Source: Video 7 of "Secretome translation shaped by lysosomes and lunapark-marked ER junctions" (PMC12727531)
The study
The authors follow single mRNA molecules in living cultured human cells to ask whether mRNAs encoding secretory and membrane proteins are translated at particular places on the endoplasmic reticulum (ER). They compare these with other mRNAs.

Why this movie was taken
It shows a comparison mRNA, encoding Sec61β, a tail-anchored ER protein that the authors class as non-secretome. The mRNA carries MS2 loops, bound by MCP-Halo (magenta), so magenta spots report mRNA. The encoded protein carries SunTag epitopes, bound by the antibody fragment scFv-sfGFP (green), so green reports SunTag peptide; it can mark finished protein as well as peptide still being made. The caption does not name the green structures. No drug treatment is stated. The caption does not name the cell line; the stable reporter lines described are U-2 OS. Single two-colour panel; 220 frames, printed clock 0 to 15.33 s (about 0.07 s per frame). Scale bar 1 µm.

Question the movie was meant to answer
How do individual SunTag-Sec61β mRNAs behave over time, and where are they relative to the green signal?

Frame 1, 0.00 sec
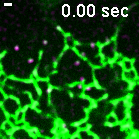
This is the peripheral ER of a living human cell, a network of tubules joined at junctions, together with individual mRNAs encoding Sec61β. The network is visible probably because finished SunTag-Sec61β has accumulated in its membrane, with the tagged N-terminus facing the cytosol where scFv-sfGFP can bind it. Sec61β is tail-anchored: its only membrane segment lies at the C-terminus and leaves the ribosome only around termination. Other work shows that such proteins are generally released and then inserted post-translationally, through the GET/TRC40 or related pathways. A secretory mRNA, by contrast, is usually held at the ER by its nascent chain, through SRP and the translocon. Yet about 30% of endogenous Sec61b mRNAs in U-2 OS cells resisted digitonin extraction, mostly without needing ribosomes (PMC4582399), so some could be held another way. The experiment asks whether Sec61β mRNAs wander freely or linger at the ER.

At the start, roughly a dozen MCP-Halo-marked mRNAs are scattered among the tubules. Several sit in open cytosol, clear of any resolved tubule, while others lie beside or over the network, including a cluster of three near one junction. Some of the off-tubule mRNAs look pale, carrying SunTag signal as well, so they may be translating away from the ER. For mRNAs over tubules, the abundant membrane protein would hide nascent peptide. One frame cannot separate attachment from chance proximity; their movement will be the test.

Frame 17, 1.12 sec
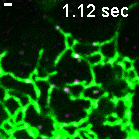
The Sec61β mRNAs now separate by mobility: some roam the cytosol while others stay beside the ER for about a second. In the open cytosol at the cell's edge, mRNAs shift, fade and reappear, and only faint signal remains there by 1.12 s. They probably move in and out of focus, as untethered mRNA–protein particles would. The cluster of three disperses, and one member appears to travel about 1.5 µm along the tubule's side. Diffusion could explain that run, although the spots cannot be followed with certainty.

By contrast, the pale spot at a tubule tip, another beside the upper network and one on the diagonal tubule stay within roughly half a micrometre while tubules shift. Lingering favours association over chance proximity, but one off-tubule mRNA is similarly confined, so slow motion alone does not prove tethering.

The ER is also remodelling: a stub near the diagonal tubule appears to extend and close a new polygon, so tubules can move to mRNAs too.

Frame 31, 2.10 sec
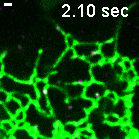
The Sec61β mRNAs make contact with the ER without being held there. One mRNA near the central junction appears to cross about 2.7 µm to the neighbouring tubule, where it overlaps membrane at 2.10 s. Its path skirts a faint strand, so diffusion or brief sliding along thin ER could explain it, and an mRNA already at that tubule blurs its identity. Another touches one side of an ER polygon, then crosses the enclosed cytosol to the opposite side. SunTag signal travels with it, so it is probably carrying nascent peptide while clear of membrane.

At the cell's edge, two SunTag-positive mRNAs return and persist for over half a second far from resolved tubules, supporting focal drift over loss. The mRNA at the tubule tip has stayed about 2 s. The bright one on the upper network sits about half a micrometre off its strand from 1.54 to 1.89 s, yet mRNA signal is on that strand again at 2.03–2.10 s, so it may have left and rebound rather than departed.

A thin tubule now arches across the central gap, again changing which mRNAs lie near membrane.

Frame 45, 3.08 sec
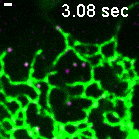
Sec61β mRNAs keep trading ER contact for open cytosol, apparently with nascent protein aboard. One on the lower edge of the upper polygons moves about 1 µm off the tubule between 2.59 and 3.08 s, and a neighbour drifts clear beside it. Both stay pale with SunTag signal away from the bright membrane, as expected if translation does not depend on ER tethering. A third, appearing nearby, shows no clear SunTag and may not be translating.

The mRNA that reached the central tubule slips off at 2.17 s, and a spot then appears about 0.8 µm away at the next tubule by 2.31–2.38 s. An mRNA is still on or beside that second tubule at 3.08 s. If this is one particle, it hopped between tubules and then lingered, as repeated short-range encounters with membrane would allow. At the cell's edge, a SunTag-positive mRNA drifts over 1 µm toward a tubule end but has not yet touched it.

The tubule-tip mRNA has now stayed about 3 s, the best candidate for real association. Yet another stays within about 1 µm in the lower central gap, only intermittently near membrane, so crowding or other anchors could also confine mRNAs.

The arching tubule has faded to a stub, and the small upper triangle has opened.

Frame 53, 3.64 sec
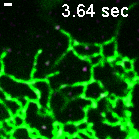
Sec61β mRNAs both leave the ER and meet it, and contact still does not predict staying. One beside a lower tubule detaches after 3.15 s and ends about 1 µm away in open cytosol, still SunTag-positive, so membrane contact is probably not needed to keep its nascent chains. Conversely, the mRNA beside the diagonal tubule moves onto it, where a pale patch persists and shifts less than 1 µm along it. That suggests brief association, though bright membrane protein could mimic the patch.

The lower-gap mRNA, previously confined, travels about 1.3 µm past a faint ER strand into the next compartment, so its confinement was temporary. The SunTag-poor mRNA smears, as expected for fast motion, then disappears, probably out of focus.

The tubule-tip mRNA persists, but the resolved tip now ends slightly short of it. It may be held by a dim continuation of the tubule, or by something other than the ER.

A thin tubule bridges the central gap by 3.29 s, then dims.

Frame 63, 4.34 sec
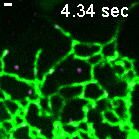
The ER and a Sec61β mRNA now come together. The diagonal tubule lengthens while the opposing stub swings up, and by 4.34 s they appear joined at a SunTag-positive mRNA. That mRNA had itself drifted about 1 µm toward the stub since 3.64 s and reached it by about 4.0 s, so both partners moved. The joining is probably tubule fusion, which atlastins drive in other work, and the encounter needs no directed mRNA transport. Meanwhile the narrow polygon below collapses as its right-hand tubule breaks and its junction shifts.

At the cell's left edge, another SunTag-positive mRNA meets a tubule end only in the last fraction of a second, so whether it will stay is unknown. The tubule-tip mRNA is again continuous with resolved ER, which favours a dim tubule continuation over the non-ER anchor I suggested.

Against tethering as a general explanation, two mRNAs in the central gap remain within about 1 µm, clear of resolved membrane, for over half a second. One carries no detectable SunTag and the other is weakly SunTag-positive, so slow motion requires neither visible ER nor nascent protein. Crowding or slow diffusion could confine them, and staying put is weak evidence of ER binding.

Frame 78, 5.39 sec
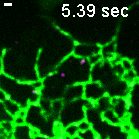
Sec61β mRNAs differ widely in how long they stay at the ER. The one that had just reached the left-hand tubule end leaves by 4.69 s and fades beside it, while a SunTag-positive mRNA from the neighbouring cytosol drifts onto another tubule by about 4.90 s and remains there at 5.39 s. Diffusive encounters of varied length could explain both. The mRNA at the new junction is also still on membrane, more than a second after first contact, so some encounters are prolonged.

The tubule-tip mRNA now looks internal: from 4.90 s, ER is resolved beyond it, strengthening the case for a dim continuation. A pale spot persists there, although its mRNA signal is weaker.

In the central gap, the SunTag-poor mRNA stays within about 1 µm, still clear of membrane. Its weakly SunTag-positive partner nears the polygon tubule, and a second SunTag-positive particle passes beside it.

The fusion I inferred is uncertain: the stub now projects past the diagonal tubule, so they may form a side junction or merely overlap.

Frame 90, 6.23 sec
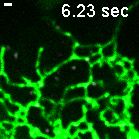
A SunTag-positive mRNA lets go of the ER. It stays on or beside the short stub and the diagonal tubule through 5.95 s, nearly 2 s after it first touched the stub, then appears off the membrane at 6.09 s and nearly 1 µm into the central gap by 6.23 s, still pale. It is probably leaving with nascent peptide aboard, so even an association lasting about 2 s is reversible. Meanwhile the stub and tubule resolve into one smooth strand, making joining more likely than mere overlap, though the detachment need not be caused by it.

The gap's pale mRNA contacts the polygon tubule at 5.67 s. By 5.95 s there are SunTag-positive mRNAs both on that membrane and in the gap, so which one it became is uncertain. The SunTag-poor mRNA remains within about 1 µm, still untethered to visible ER.

At the cell's left edge, a SunTag-positive mRNA sharpens into view in open cytosol from 5.95 s, probably entering focus. By contrast, the former tubule-tip spot persists beyond 6 s, the longest apparent association, although the surrounding ER has dimmed again.

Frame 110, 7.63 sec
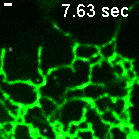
The ER reaches a Sec61β mRNA again, without clearly keeping it. The SunTag-poor mRNA in the central gap, confined there since about 3.8 s, shifts little while the diagonal tubule bows toward it, and the two touch between 6.72 and 6.93 s. It shows no clear SunTag before contact, so a nascent chain is unlikely to have drawn it there. From 7.14 s the mRNA is no longer distinct at that kink, so it has left, gone out of focus or become hidden by bright membrane. The tubule's other end then separates from its junction, at least in focus, while the nearby stub retracts.

The SunTag-positive mRNA that had just left the tubule probably stays in the gap, clear of membrane, as one of two SunTag particles lying about 0.7 µm apart. Both show mRNA signal in some frames and not in others; one has it at 7.56 s and has lost it at 7.63 s, in the same place. These are therefore probably translating mRNAs whose MCP-Halo signal fluctuates, although fast motion between channel exposures could also separate the signals.

The former tubule-tip mRNA still persists on its ER strand. But a SunTag-positive mRNA in the lower cytosol also stays within about 0.6 µm for 1.4 s, clear of resolved membrane, so prolonged confinement does not require visible ER contact.

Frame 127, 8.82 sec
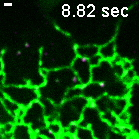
The ER is building new membrane contacts among mobile Sec61β mRNAs. The stub below the upper polygons grows about 1.5 µm between 7.5 and 8.7 s, roughly 1.3 µm per second, and by 8.82 s reaches the tubule below, closing a new polygon. Microtubule ends in reconstituted systems grow only about 1–3 µm per minute (PMC7090928), so motor-driven sliding along an existing microtubule is likelier than riding a growing end, though neither is labelled. One or two mRNAs stay beside the growing strand, and one appears to follow it for about 1 µm; attachment and chance proximity remain possible.

At the left-hand junction, a SunTag-positive mRNA meets the tubule by 7.84 s, apparently slides to the junction, then is lost by 8.40 s. Conversely, the mRNA on the upper polygon's lower edge remains within about half a micrometre as nearby ER rearranges, and another occupies a short free-ended tubule below for most of the time from 8.05 s. Contact times therefore still vary widely.

The central SunTag particle shows mRNA signal in every frame from 8.19 s and stays within about 0.6 µm, clear of membrane, as expected of an mRNA translating in the cytosol.

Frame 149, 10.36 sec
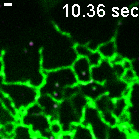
Sec61β mRNAs cross, ride and leave the ER. Of two mRNAs beside the new polygon's left wall, one touches the membrane at 9.10 s and is inside the polygon by 9.24 s, presumably passing above or below the tubule. The other is probably the one on the polygon's floor from about 9.3 s, which travels roughly 1.5 µm along it by 10.36 s without clearly leaving membrane. Such a path suits loose, surface-hugging association, though which bond holds it is unknown. A third leaves the polygon's upper edge by 9.10 s; one of those inside remains in the enclosed cytosol at 10.36 s, their identities blurred. The SunTag-positive mRNA on the short free-ended tubule comes off after more than a second, by about 9.3 s, and ends nearly 1 µm away in cytosol, still pale, as expected if nascent chains do not anchor it.

Other contacts are brief: one mRNA stays at the left tubule's bend for roughly 0.3 s, then is lost. A pale spot on the V-shaped strand at 9.87–10.08 s probably accounts for the one just off it at 10.36 s.

In the central gap, two SunTag-positive mRNAs disappear by 9.87 s; two similar ones are present at 10.36 s, consistent with focal drift.

The newly closed polygon remains closed throughout, so this ER connection lasts at least 1.5 s.

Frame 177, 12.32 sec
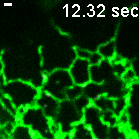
Sec61β mRNAs repeatedly visit one thin ER strand without any of them clearly settling there. On the V-shaped strand beside the central gap, an mRNA overlaps membrane at 10.71 s, and a bright SunTag-positive spot occupies the strand's end at 11.34 s. By 11.69 s that end is empty and an mRNA lies about 1 µm off it, on the cytosolic side below, where one remains at 12.32 s. By then another pale spot is on the strand. Diffusive exchange explains this well, although the same mRNA could be returning.

Some contacts last longer: a pale patch on the neighbouring thicker tubule stays within about 0.6 µm from 11.34 to 12.32 s, probably an mRNA associated with the ER, though its bright membrane hides any nascent peptide. The SunTag-positive mRNA free near the short tubule at 10.36 s probably does not rejoin it: a similar one hovers close by, then by 11.83 s meets the end of the tubule facing it, where mRNA signal remains at 12.32 s.

At the cell's edge and inside the upper polygon, mRNAs come and go, then are almost lost by 12.32 s, consistent with focal drift, though weakening MCP-Halo signal could contribute.

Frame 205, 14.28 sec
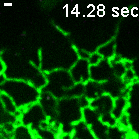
Sec61β mRNAs that are probably being translated stay put both with and without visible ER. In the peripheral cytosol, one beside the left tubule remains within about 0.5 µm from 13.30 to 13.93 s, and another stays within roughly half a micrometre from 12.95 s. Both carry SunTag signal clear of membrane. Inside the large polygon, a SunTag particle with fluctuating mRNA signal is confined for about 1.6 s. Crowding or a non-ER anchor probably slows them.

Contacts also continue. On the facing tubule's end, mRNA signal keeps returning within about half a micrometre until 13.86 s, some 2 s after docking, though more than one mRNA visits. On the V-shaped strand, an mRNA stays from 12.53 to about 13.2 s and lies just off it by 13.37 s. Another moves about 0.7 µm along the strand below the upper polygon over 0.6 s.

The left finger-like tubule's base sprouts a branch about 1.5 µm long by 14.28 s, lengthening at roughly 1.5 µm per second, probably by motor-driven sliding along a microtubule, with no mRNA clearly riding its tip.

Edge mRNAs returned brightly after 12.32 s, so signal loss alone cannot explain that disappearance; their near-simultaneous fading by 14.28 s again suggests focal drift.

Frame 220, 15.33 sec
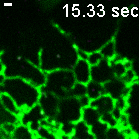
Sec61β mRNAs end the recording as they began, meeting the ER often but needing no visible contact to keep their SunTag signal. Two SunTag-positive mRNAs reappear in the edge cytosol from 14.42 s, again favouring focal drift over loss, and each stays within about 0.7 µm until the end. The growing branch extends toward one but stops short of it.

The lower-gap mRNA moves about 1 µm away by 14.84 s, then reverses and touches the left tubule by 15.12 s, where signal remains at 15.33 s. Reversal without a track suggests diffusive search, if it is one particle. Beside the upper polygon, mRNAs touch tubules for only a few frames.

A SunTag-positive mRNA beside the facing tubule barely moves from 14.42 to 14.84 s, while the strand below it, broken at 14.28 s, is continuous again, so ER may have come to it. By 15.33 s a pale spot lies against that strand, while a SunTag-poor mRNA, seen from 14.91 s, sits just off it. Meanwhile, the upper polygon narrows as its left junction slides.

Overall, this mRNA behaves as mostly untethered, with occasional longer, usually reversible ER association; crowding or bright membrane could mimic some stays.

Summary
Sec61β's membrane anchor lies at its C-terminus, so other work predicts that insertion follows ribosome release and nascent chains need not hold its mRNA at the ER. Even so, about 30% of endogenous Sec61b mRNAs in U-2 OS cells resisted digitonin extraction, mostly without needing ribosomes (PMC4582399). The network is visible probably because finished SunTag-Sec61β fills its membrane. At 0.00 s mRNAs lay both in open cytosol and beside tubules, several carrying SunTag. They then exchanged between these places: one crossed a polygon by 2.10 s, others left tubules with SunTag by 3.08 and 3.64 s, and one that had stayed nearly 2 s left by 6.23 s. Another apparently rode about 1.5 µm along a polygon's floor by 10.36 s. The upper tubule-tip mRNA stayed within about 0.2 µm for almost 9 s, until its signal faded. Meanwhile the ER extended, joined and retracted; a polygon closed by 8.82 s was still closed at 10.36 s. SunTag-positive mRNAs remained off-membrane at 15.33 s. MCP-Halo signal weakened several-fold overall, so late disappearances are poor evidence of mRNA behaviour.

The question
The movie answers partly. It shows clearly that SunTag-positive mRNAs occur away from resolved ER (0.00, 3.08, 10.36, 15.33 s) and that many ER contacts are brief or reversible (2.10, 3.64, 6.23 s). Most mRNAs therefore behave as untethered, probably translating in the cytosol. A minority linger, most convincingly the upper tubule-tip mRNA (0.00–8.82 s). The movie does not establish what fraction is ER-bound, because focal drift, fading and crossing paths break tracks. No secretory mRNA appears in it; in the companion movie, a SunTag-positive cytERM mRNA stays within about 0.2 µm for 33 s, which most mRNAs here do not approach. Bright ER membrane hides nascent peptide, so translation on tubules cannot be judged, and SunTag beside an mRNA could be finished protein.

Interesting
One mRNA stayed on an ER strand for almost 9 s, as still as the cytERM example: its mean squared displacement over 1 s was about 0.013 µm², below the 0.055 µm² boundary used in the authors' secretory-reporter videos. Some Sec61β mRNAs may bind ER through ribosomes, RNA-binding proteins or early chain contacts, but a fixed non-ER anchor beside the strand could also hold it. I have high confidence in the stay and low confidence in its cause. Puromycin, which removed SunTag translation spots in another live-imaging study (PMC9217131), or mutating the tail anchor, would test whether nascent chains hold it.

Some SunTag-positive mRNAs were confined without visible ER (6.23–7.63 and 12.95–14.28 s), and so was one with no detectable SunTag for about 3 s from 3.8 s. Confinement therefore needs neither visible ER nor nascent protein; crowding, cytoskeleton or unseen membrane could cause it. I am fairly confident of the confinement and unsure of the cause. A bright luminal ER marker, labelled cytoskeleton and comparison with puromycin-released mRNAs would separate these.

Moving tubules met slowly drifting mRNAs (4.34, 6.72 s), and stubs grew at over 1 µm per second. Network remodelling may therefore create contacts without mRNA transport, inflating apparent association. I am moderately confident that contacts arise this way, but not that they matter functionally. Measuring encounter and dwell times while slowing ER dynamics, for example with nocodazole, would test it, with mRNA motion measured too.

